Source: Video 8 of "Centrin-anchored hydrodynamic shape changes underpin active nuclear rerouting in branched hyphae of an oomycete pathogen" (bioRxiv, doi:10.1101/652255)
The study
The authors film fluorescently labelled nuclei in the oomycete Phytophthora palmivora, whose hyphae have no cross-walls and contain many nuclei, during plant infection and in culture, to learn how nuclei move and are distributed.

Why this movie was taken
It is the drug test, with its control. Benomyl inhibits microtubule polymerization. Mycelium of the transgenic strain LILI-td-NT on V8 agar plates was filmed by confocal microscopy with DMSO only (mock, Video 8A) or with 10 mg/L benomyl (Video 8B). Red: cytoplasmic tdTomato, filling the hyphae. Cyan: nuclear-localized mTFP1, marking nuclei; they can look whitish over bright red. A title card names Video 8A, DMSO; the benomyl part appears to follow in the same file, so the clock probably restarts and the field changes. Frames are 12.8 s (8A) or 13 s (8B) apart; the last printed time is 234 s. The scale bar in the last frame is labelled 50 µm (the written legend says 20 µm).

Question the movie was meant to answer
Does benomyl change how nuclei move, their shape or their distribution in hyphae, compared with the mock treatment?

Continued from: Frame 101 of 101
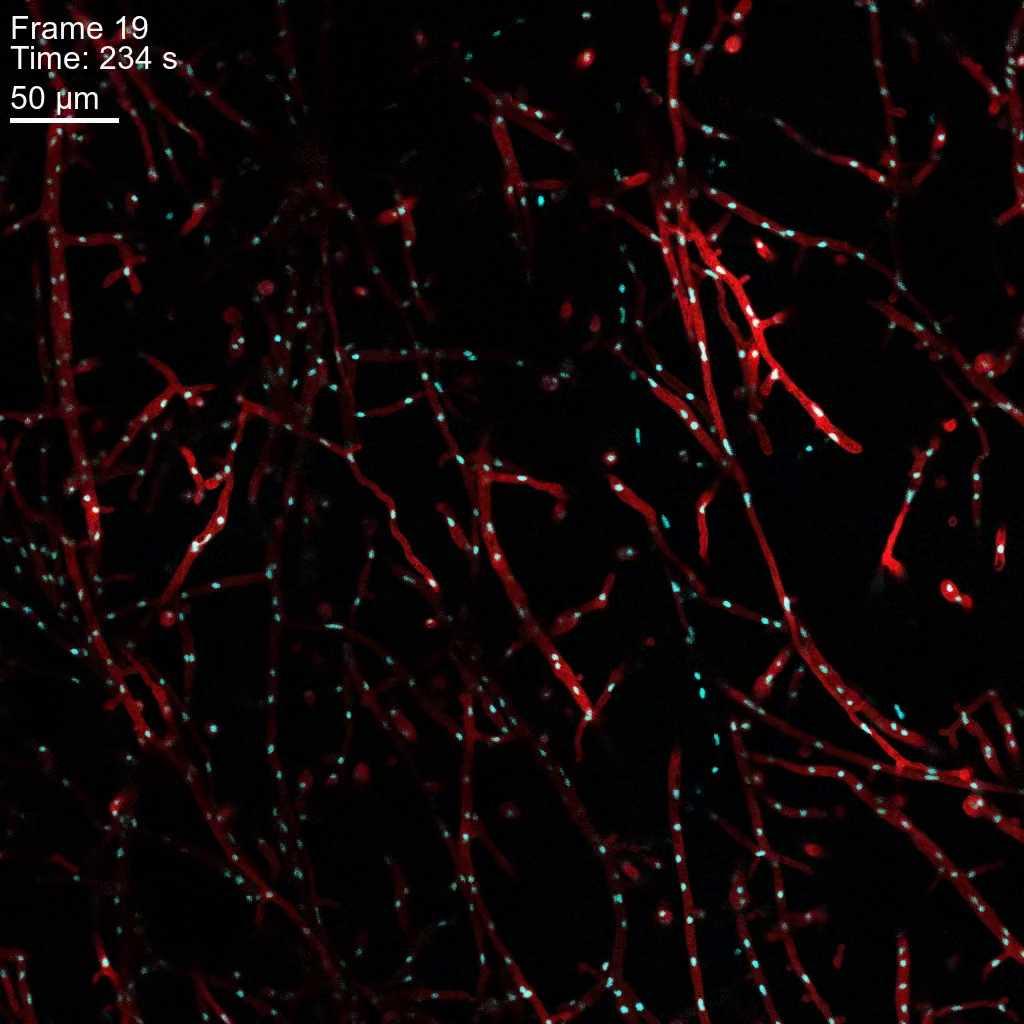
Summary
*P. palmivora* shares many nuclei along wall-bound, cross-wall-free hyphae, so transport along the tubes must supply trunks, branches and tips with genomes. In the DMSO mock (0–166 s), nuclei stayed dispersed, mostly in single file, and many were spindle- or rod-shaped. Each hypha moved its nuclei at its own pace: some stayed put, while whole files streamed about 40 to 60 µm at near 0.3 µm/s. Some nuclei resisted their stream: a 13 µm rod crept at about 0.1 µm/s, and others lingered at a junction or bent around it. One nucleus, probably followed by a second, entered a short side branch. Late in the run, two nuclei probably ran about 20 µm in 12.8 s, and in the crossing hypha a stretched group ran back toward the junction while compact nuclei went the other way.

Under benomyl (0–234 s, another field), nuclei also stayed dispersed, but most were short ovals that barely moved. A few hyphae still streamed oval nuclei for tens of micrometres at about 0.35 to 0.65 µm/s. One nucleus slid about 8 µm and rounded up, then reversed and stretched again. Bulk flow, microtubule motors and actin could each contribute, and the movie labels none of them.

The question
The movie answers it partly. Shape shows the clearest difference: about a quarter of mock nuclei (a fifth at matched magnification; frames 31–32) are more than 2.5 times longer than wide, against about 3% under benomyl (frames 78–101). This fits lost microtubule-based pulling. Movement is generally slower: among nuclei that could be tracked, the median net speed is about 0.06 µm/s in the mock and 0.015 µm/s under benomyl, and 31% against 3% exceed 0.15 µm/s. Yet fast streams persist, so flow-like transport survives while stretched, independently moving nuclei become rare. No treated run matched the mock's probable burst above 1 µm/s, but such bursts are hard to follow at 13 s per frame. Distribution shows no collapse into clumps. One field per treatment, no microtubule marker and the low benzimidazole sensitivity of oomycetes (PMC4873504) prevent a firm mechanism.

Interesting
1. Under benomyl, in a file that keeps mTFP1 almost without cytoplasmic tdTomato, one nucleus lengthens when it moves and rounds up when it stops, and two nuclei reverse about 50 s apart. Pulling on single nuclei by residual microtubules or actin is my guess. I am confident of the reversals but not of their cause, nor of why tdTomato is missing. Actin and microtubule markers, higher drug doses and viability dyes would test this.

2. In the mock, stretched and compact nuclei move in opposite directions in one tube, and displacement rises along one parallel file. Motor pulling fits the first; flow through tubes of different width could explain the second. Confidence is moderate, because identities are inferred between frames. Faster imaging with tracer particles or photoactivated cytoplasm, plus osmotic gradients, would separate them.

3. Benomyl-treated hyphae carry many short, knobby side branches. Microtubule loss may disturb tip polarity, but colony age or region could explain them. Confidence in a drug effect is low. Following the same hyphae before, during and after washout, with labelled microtubules, would test it.

